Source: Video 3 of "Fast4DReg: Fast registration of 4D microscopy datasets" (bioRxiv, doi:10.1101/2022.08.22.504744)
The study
The authors developed software that estimates sample drift between frames of 2D or 3D microscopy videos and shifts the images to compensate. They test it on synthetic and acquired datasets alongside other open-source tools.

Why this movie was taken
It is the test on real biological images. A living monolayer of human umbilical vein endothelial cells (HUVECs) was labelled with sirActin, which marks the actin cytoskeleton, and imaged in 3D on an LSM880 Airyscan confocal (63x oil objective; 24 z-slices, 200 time points). No treatment is mentioned. The same recording appears in three panels, left to right: "original" (uncorrected), "Fast4DReg" and "Correct3DD" (the Correct 3D drift tool). The strip under each panel is unlabelled, probably a side view (y-projection) showing depth; whether the upper view is one plane or a projection is not stated. Colour appears to code intensity, dark purple to yellow-white; no key is given. Scale bar 5 µm. The printed number runs from 1 to 200 and counts frames; the time interval is not stated.

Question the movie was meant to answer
How does the position of the monolayer in the image, laterally and in depth, behave over time in the uncorrected recording and in each processed version?

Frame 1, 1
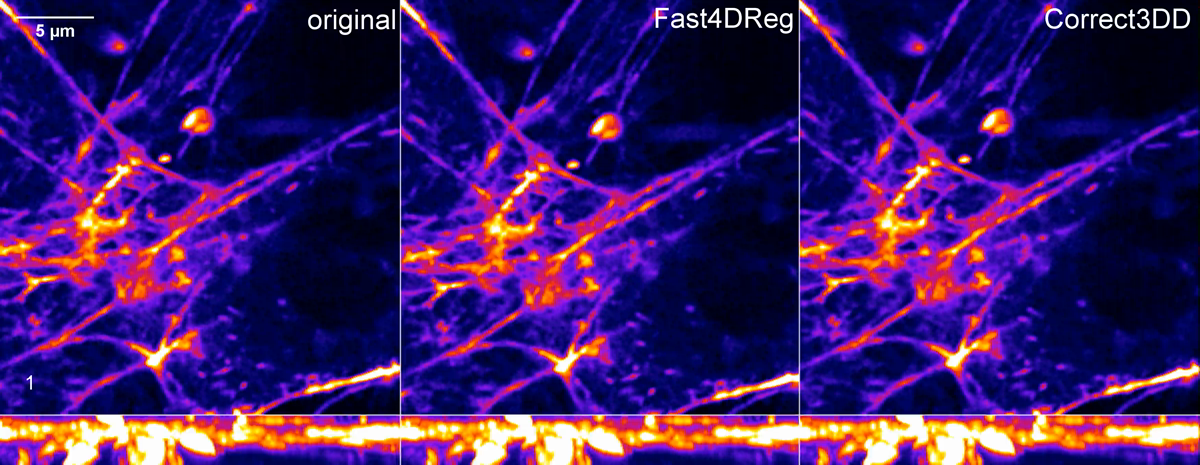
These endothelial cells normally line a vein as a thin sheet, held together by junctions and to the substrate by adhesions. Actin filaments bear the load: stress fibres bundled with myosin II pull on both kinds of anchor, while branched networks push membrane out in ruffles and protrusions. SirActin, a jasplakinolide-derived probe, binds filaments rather than monomers, so its signal reports where F-actin is concentrated.

The field is only about 26 µm wide, probably parts of a few cells, with no junction marker to separate them. Long, straight bundles, probably stress fibres or junctional cables under tension, converge on a dense meshwork, and a star-shaped node below it gathers several bundles. Beside them lies an actin-poor area, perhaps over a nucleus or thin cytoplasm. The rounded bright bodies may be protrusions or actin-coated vesicles. In the probable side view, the sheet is a thin band with thicker actin masses at the meshwork.

The test is to separate movement of the whole sample, which carries every structure together, from actin remodelling, which changes structures relative to one another. All three panels show the same architecture now; Fast4DReg's slight offset is image placement, not cell movement. One frame cannot show drift.

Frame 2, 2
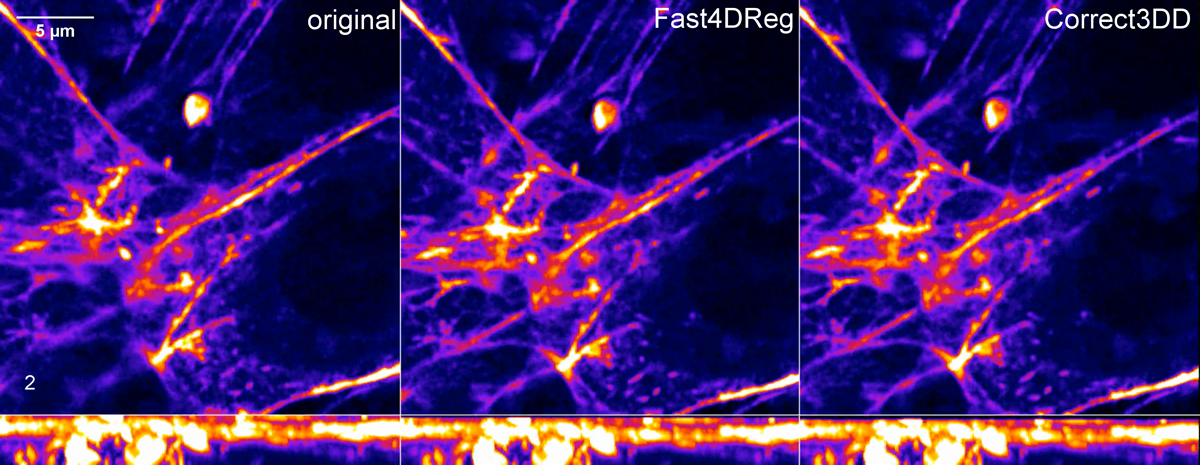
The monolayer has shifted in depth relative to the optics, and only some of the change is the actin itself. In the original, the fibres running into the star-shaped node from the left and the bundles crossing above the meshwork fade, while the broad diagonal bundle and the rounded body brighten. Both corrected panels keep much more of those fading fibres, as expected if the upper view is a single optical section now cutting the cells at another level. The star node barely moves sideways, so lateral drift is small here.

Some changes survive both corrections. The small body beside the meshwork turns from lying flat to upright, the rounded body brightens and shifts about half a micron, and an arm of the star node intensifies. Probably these are short actin-rich protrusions bending and filaments being added or gathered, while adhesion-anchored bundles hold their paths. Imperfect depth correction could explain part of the brightening.

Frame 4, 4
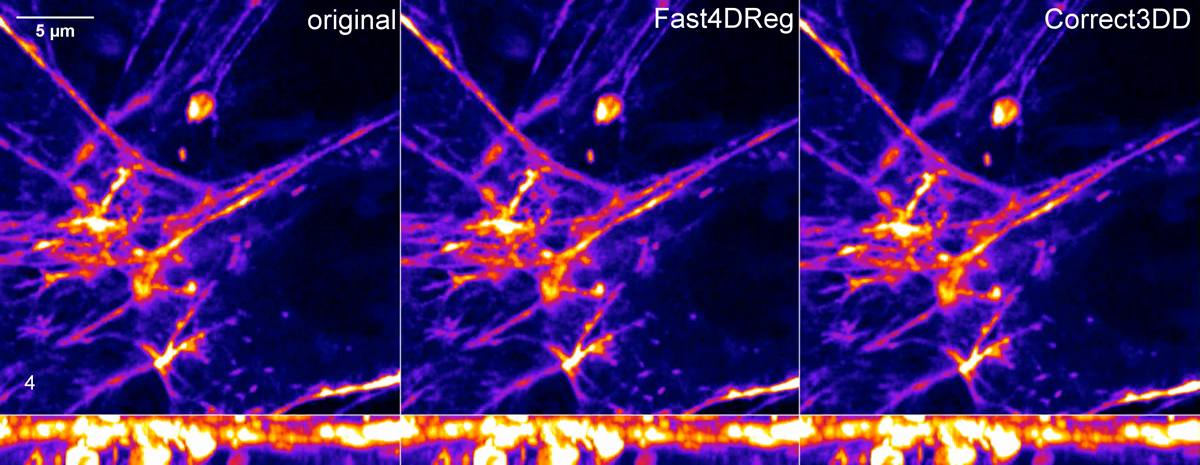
The sheet's depth shift has reversed. In the original, the bundles blur further and then return sharply with those entering the star node from the left, while small puncta beside the node fade. The focal section has probably gone from near the upper cell surface, where short microvilli or small ruffles would look punctate, back to the basal stress fibres. The bundles therefore never disassembled. The puncta fade in both corrected panels too, so some depth error may have remained. All structures step sideways together by over half a micron in Correct3DD, more than in the original, so that is probably image placement.

Against these steady bundles, the small actin body leaves the fibre crossing and travels about a micron in one direction in every panel, perhaps as a moving vesicle or detached protrusion. The block under the meshwork becomes brighter and more compact, possibly through myosin gathering filaments or a change in level. The rounded body dims again, so its earlier brightening was not lasting actin build-up.

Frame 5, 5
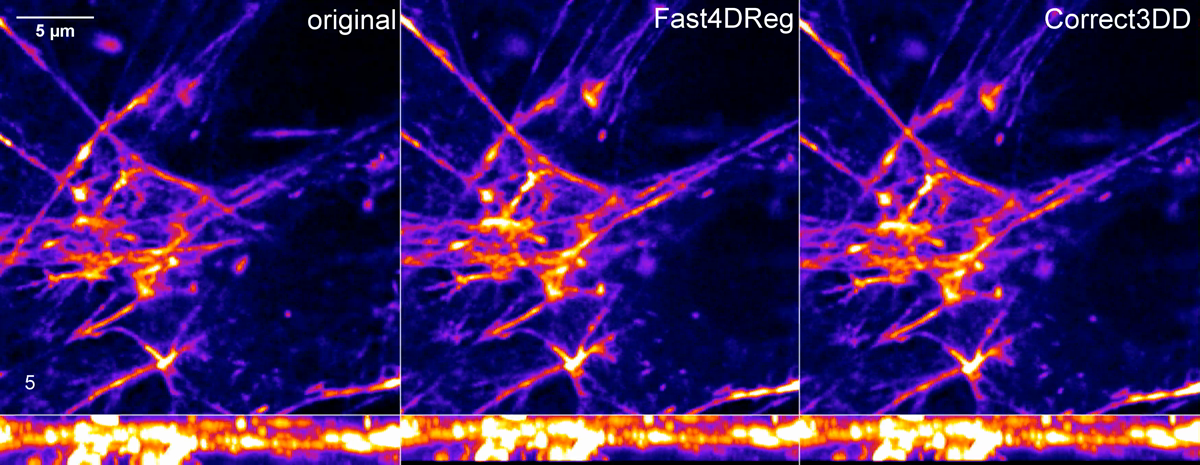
The sheet shifts in depth again, farther this time, and the cells' fibres prove to lie at several levels. In the original, the broad diagonal bundle nearly vanishes while a straight fibre sharpens over the actin-poor area; a faint blur already lay there at clock 4, so it probably came into focus rather than assembled. Both corrected panels keep the diagonal bundle and show that fibre only weakly. Their side views gain an empty strip at the bottom, as expected if the stack was shifted back in depth. The star node hardly moves sideways. My earlier split into upper puncta and basal bundles was too simple, since puncta and the diagonal bundle fade together here.

The small actin body advances another 1.5 µm or so toward the rounded body in every panel, so it is moving relative to the bundles. The rounded body becomes a dimmer wedge in all three, perhaps a protrusion collapsing, though leftover depth error could contribute.

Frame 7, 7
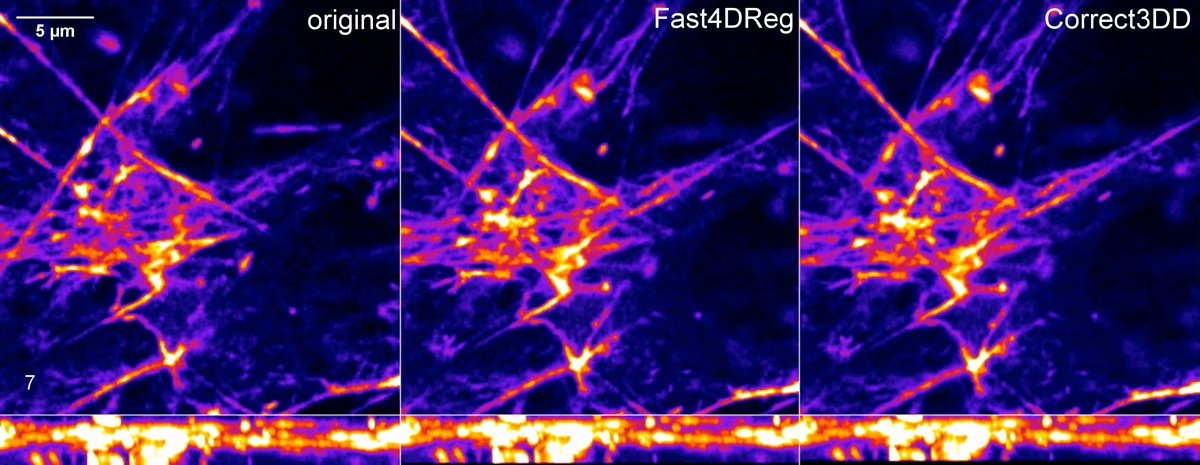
The actin bundle below the meshwork is retracting. Its pointed end, between the meshwork and the star node, is drawn in steadily by more than 2 µm in all three panels, while the main fibre crossing hardly moves, so neither drift nor focus explains it. The adjoining actin block brightens and a faint thread marks the bundle's old path. Probably an adhesion at the tip slipped or let go, so myosin tension reeled the bundle in and left something like a retraction fibre.

The sheet's depth shift first deepens, with the star node fading and the straight fibre sharpening in the original, then partly reverses. The corrected panels hold the node steady; in the original it creeps sideways by about half a micron. The diagonal bundle thins even after correction, through remodelling or leftover depth error.

The rounded body is compact and bright again, so my "collapsing protrusion" was wrong. The small actin body backs up by nearly a micron, which weakens the idea of directed transport.

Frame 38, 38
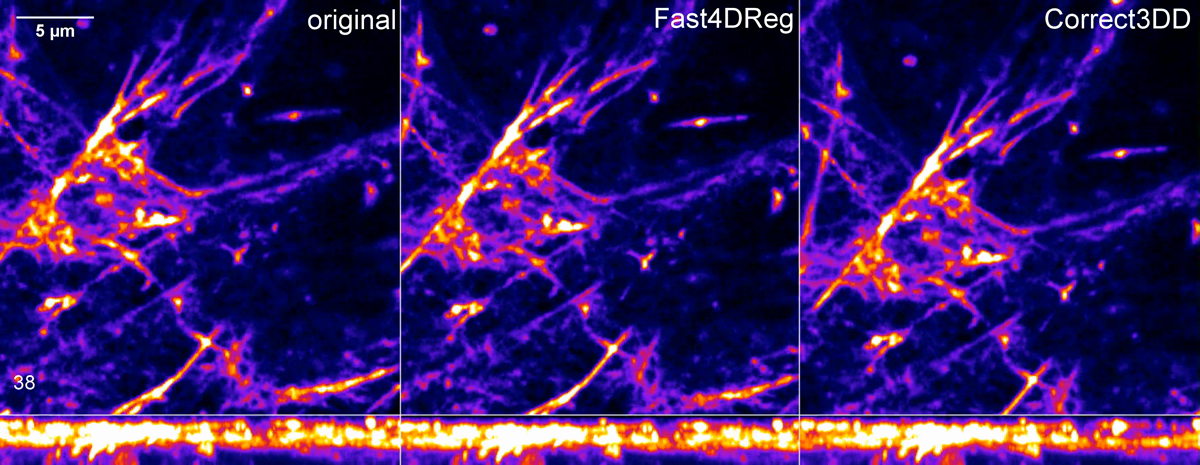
The cells have reorganised their contractile actin. By about clock 11 the retracted bundle's end was hooked to a thread from the star node, and by clock 17 the two had straightened into one strand, as a line does when pulled from both ends. The adjoining block then shrank and is gone, its filaments probably disassembled or drawn into strands. The meshwork is now a compact triangle with a concave edge facing the actin-poor area, the shape tension gives an edge held at both ends. The fibre along its flank has become a thick cable fanning into several bundles, probably by myosin-driven merging. Beside the fan, a short actin rod curved into a ring about 1.7 µm wide at clock 23–26, perhaps actin on a large vesicle or a circular ruffle.

In the original, the whole sheet swings through depth about once every six frames, across roughly a quarter of the stack. Such regular motion of every structure together suggests the instrument, perhaps temperature or focus cycling, rather than contraction. Both corrected panels damp it but slip gradually to the level of the straight fibre. Correct3DD displaces everything by about 3 µm relative to the original, where the straight fibre has moved about 1 µm.

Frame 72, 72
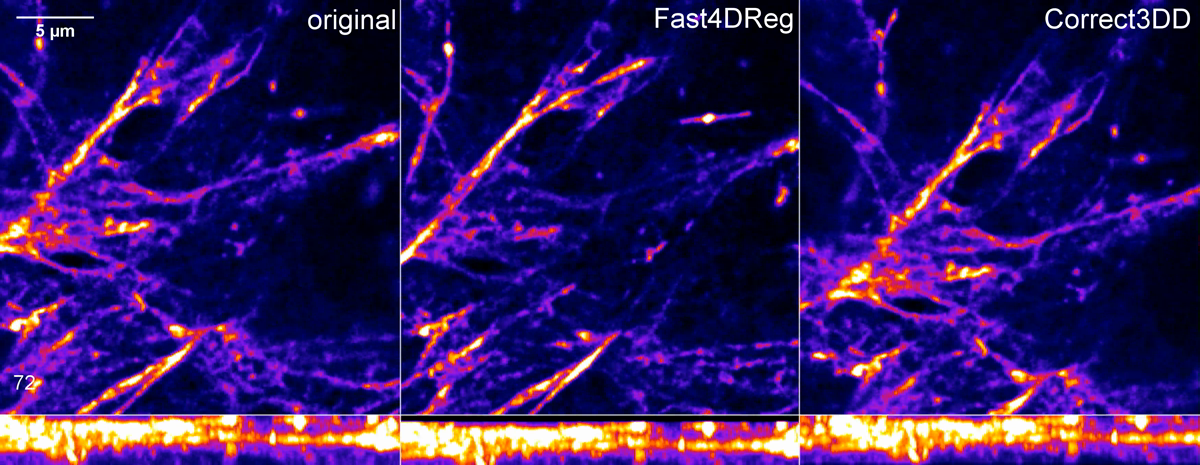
The meshwork has come apart into separate tension-bearing strands. The dense triangle thins in all panels and stays reduced as the focus sweeps through depth, so focus alone cannot explain it. Its filaments were probably disassembled or drawn into the strands that now converge at its base, where an oval gap rimmed by actin has opened. That gap could be a thin spot or a separation between cells. Below it, several bundles parallel to the main cable have strengthened, probably stress fibres growing along shared tension.

The diagonal bundle is bright in the original and continues into the concave edge, so its earlier fading owed much to focus rather than disassembly.

The two corrections have parted in depth, by about three of the 24 slices, between about clock 55 and 72. Fast4DReg stays at the level of the straight fibre, to which it had slipped; Correct3DD loses that fibre and returns toward the level of the opening frames. Neither has therefore held one level throughout. Correct3DD's sideways displacement from the original has grown to about 4 µm.

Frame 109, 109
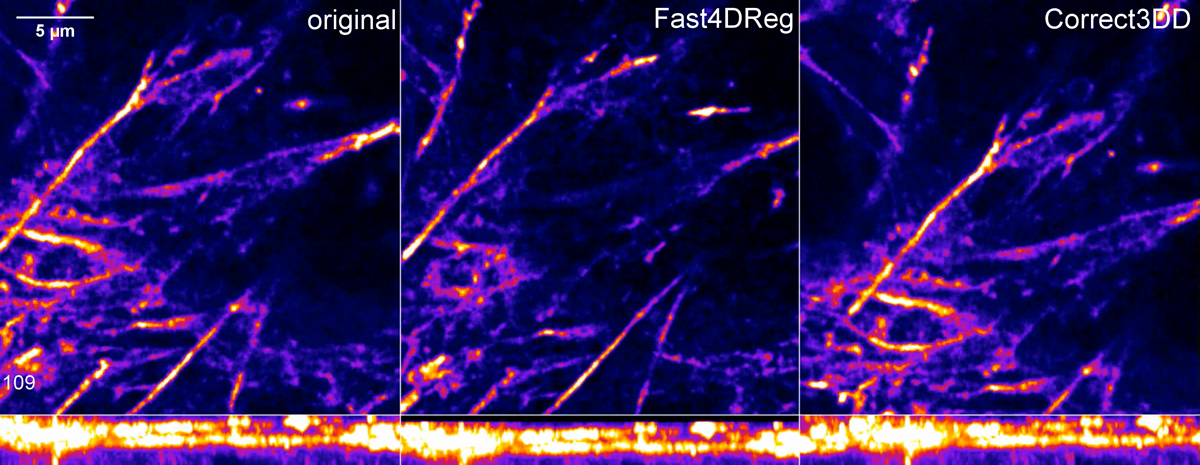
A new actin ring has formed around an opening beside the main cable. The oval gap of clock 72 did not simply widen: it narrowed to a slit by about clock 88 and lost its outline by about clock 94, as its lower rim shortened. At the same site an upper bundle then strengthened, and a curved lower bundle completed the outline at about clock 104–106. The eye-shaped space is now up to about 3 µm wide. At Fast4DReg's level, where the straight fibre stays sharp, a ragged actin patch appeared by about clock 98 and hollowed into a patchy ring, so the structure spans more than one level. Tension in the surrounding cortex probably holds it open, while the rim cable resists spreading, as at tunnels in toxin-treated HUVECs (PMC5490010). A through-cell tunnel, a gap between cells or a vacuole could all look like this.

Around it, the meshwork's concave edge has broken up and the main cable is thinner and straighter. The star node has given way to straight bundles meeting in a V, with the apex about 4 µm nearer the actin-poor area, probably through fibre growth or re-anchoring.

Correct3DD's sideways offset from the original has grown beyond 5 µm, probably image placement rather than cell movement.

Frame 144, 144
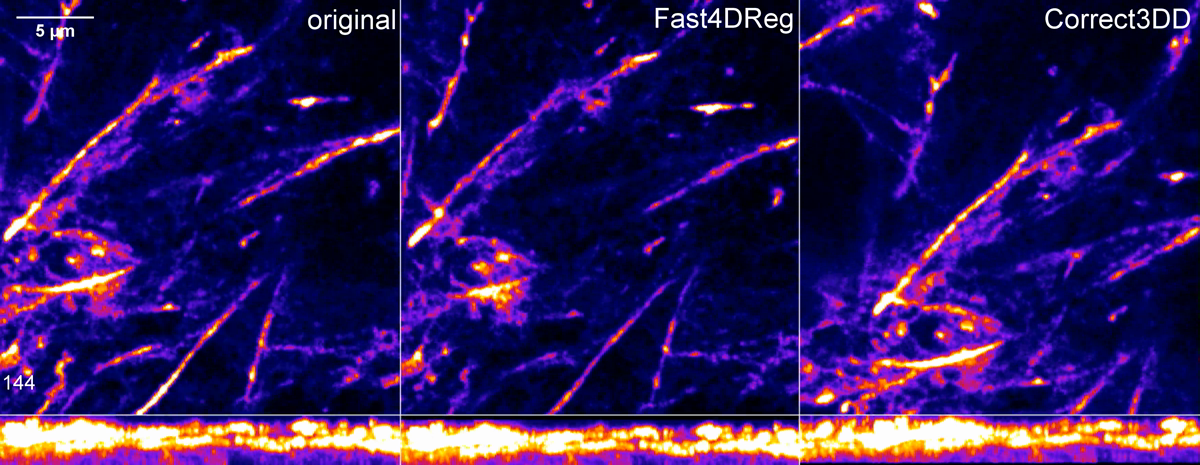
The opening beside the main cable has persisted, and its rim has become stronger. Its lower rim, a thin curve at clock 109, is now a thick, straighter bundle in the original and Correct3DD, and its upper rim runs into the cable's end. Probably myosin gathered and aligned filaments under shared tension.

At Fast4DReg's level, the hollow, patchy ring has become a dense, ragged actin cluster, while several puncta lie inside the opening at the other level. The hole is therefore partly filling. In toxin-treated HUVECs, Arp2/3-driven membrane waves close tunnels held by a rim cable (PMC5490010), so that may be happening here; podosome-like or vesicle-associated actin could look similar.

The small actin ring near the cable's far end has shrunk from about 1.4 to 1 µm across and come closer to the cable, as a shrinking vesicle or closing ruffle might. The two bundles of the V have dimmed and parted at their tips by about 1.5 µm in Fast4DReg, probably through an anchor slipping or remodelling.

Both corrections damp the depth rhythm several-fold but still hold different levels. Correct3DD's sideways offset from the original has reached about 6.7 µm.

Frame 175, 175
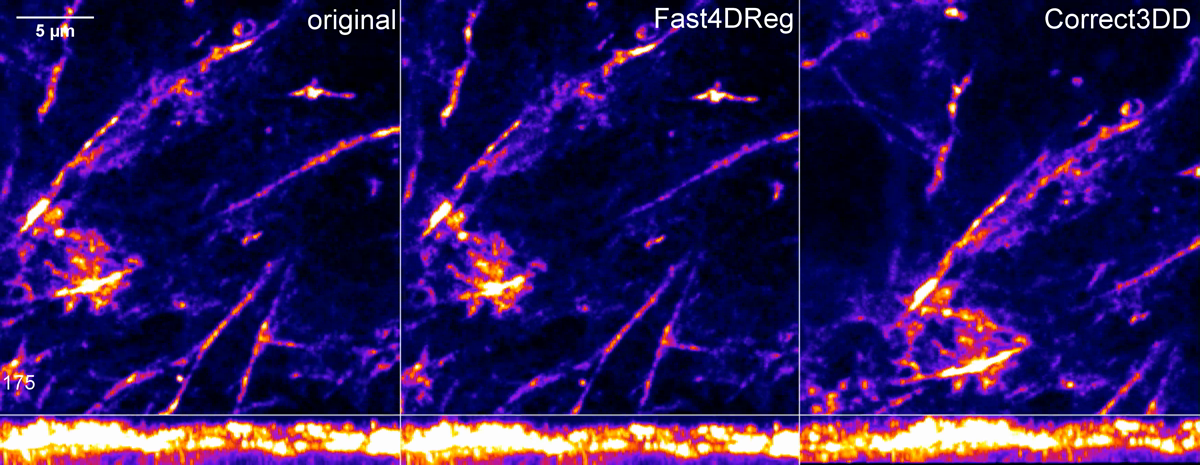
The opening beside the main cable is being filled further with actin, though it is not closed. Where Correct3DD showed an eye-shaped rim around isolated puncta, a straighter, triangular rim now encloses a mesh, leaving a smaller gap near the cable's end. As the original sweeps through depth, the actin cluster stays bright after nearly all the stress fibres vanish, so it extends beyond their level. Branched assembly closing the hole still fits, but so would a ruffle or podosome-like protrusion.

The cable's end beside this opening has drawn inward by about 1 µm, and the cable is thinner and slightly bowed, with a broader mesh along its flank. Probably its anchor slipped and tension fell. At its far end, the small actin ring, still about 1 µm wide, has come to lie against the cable and brightened, perhaps as an actin-coated vesicle tethered there or a small circular ruffle.

Fast4DReg and Correct3DD still hold depth well, while Correct3DD's sideways offset reaches about 8 µm.

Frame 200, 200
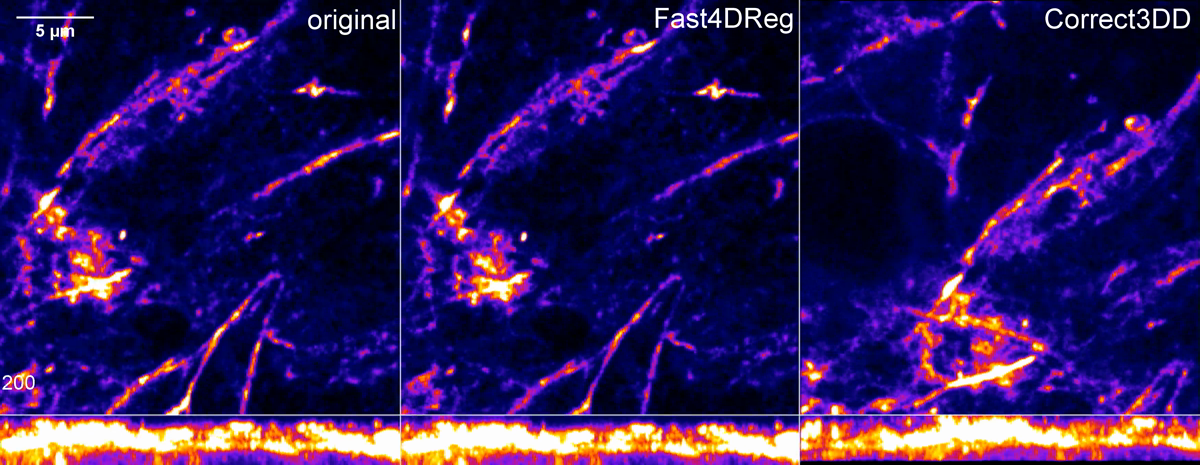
The main cable is losing tension and fraying. In all panels, its end beside the filling hole draws in by nearly another micron, and the bundle splits into two roughly parallel strands joined by mesh, probably as its anchor slips and crosslinks loosen. The ring slides about a micron along it, so it is mobile and perhaps vesicle-like. The V bundles meet again at their tips, so their earlier parting did not last.

The opening stays unclosed: at Correct3DD's level a straight upper bundle and a side wall complete a four-sided rim around mesh and small gaps. When the original loses the fibres, two short actin ridges and an oblique rod at the cable's end persist, fitting a ruffle- or podosome-like structure at another level.

The monolayer's main instability is in depth. The original keeps its six-frame swing to the end, and its sheet also lies deeper in the stack than at clock 1, while both corrections hold much steadier. Laterally the original's field has crept only about 1.3 µm since clock 1, yet Correct3DD's offset reaches about 9 µm, probably because remodelling misled its alignment.

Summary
HUVECs carry tension on actin bundles anchored at adhesions and junctions, with branched meshwork between them. Over the movie they replaced this network almost completely. At clock 1–5, bundles met a dense meshwork and a star-shaped node. By clock 7 one bundle had retracted more than 2 µm, probably after an anchor slipped; its end then straightened into a strand with the star node by clock 17. By clock 38 a thick cable had formed along the compacted meshwork, which thinned into strands by clock 72. An oval gap beside the cable at clock 72 lost its outline by about clock 94; at the same site a new actin rim closed around an opening about 3 µm wide at clock 104–109, and filled partly with actin by clock 144 without closing. The star node gave way to bundles meeting in a V. From clock 144 to 200 the cable's end drew inward and the cable frayed, suggesting falling tension. Myosin pulling and filament turnover probably drove these changes, but neither was labelled. With no junction marker, some may belong to neighbouring cells.

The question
The movie answers this mostly. In depth, the uncorrected sheet swings regularly, about once every 6.2 frames from start to end, across roughly a quarter of the stack (about 5–6 of 24 slices, if the strip shows them all), and also sinks slowly. So steady a rhythm suggests an instrument cycle rather than cell behaviour. Both corrections cut the swing three- to fourfold. Both also slip slowly: Fast4DReg by about four slices by clock 65, then it is steady; Correct3DD slips similarly until about clock 55, then returns nearer its starting level, leaving the two about three slices apart from clock 72. Laterally, the original creeps only about 1.3 µm and Fast4DReg stays within 0.7 µm of it. Correct3DD is displaced from the original by about 3 µm at clock 38, 6.7 µm at 144 and 9 µm at 200, so it adds displacement. Without a fixed marker, slow drift cannot be separated fully from remodelling.

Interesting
1. The opening (clock 104–200) could be a transcellular tunnel, a gap between cells or a vacuole, with partial actin-driven filling. I am confident of the rimmed space, unsure of its identity or its link to the earlier gap. A membrane dye, VE-cadherin and an Arp2/3 inhibitor such as CK-666 would help decide.

2. The cable forms, then frays. The kymograph, on a fixed line in Correct3DD, shows separate bundles converging by about frames 100–120, but its downward slope and some convergence probably reflect that panel's offset. Bundling is fairly certain; changing tension is a guess. Laser cutting early and late, with labelled myosin and paxillin, would test it.

3. A small actin ring appears at clock 23–26 and, probably as one structure, shrinks from about 1.7 to 1 µm by clock 136 and settles against the cable's far end. It may be actin on a vesicle or a circular ruffle; a membrane dye or fluid-phase dextran would tell.

4. The isolated straight fibre over the actin-poor area persists from clock 5 to 200, gains a bright knot and moves about 3 µm, of which over 1 µm may be shared with the whole field. It may be a loosely anchored bundle, perhaps stabilised by sirActin. I am moderately sure that part of the movement is its own. LifeAct at low expression, with nuclear and adhesion markers, would test this.

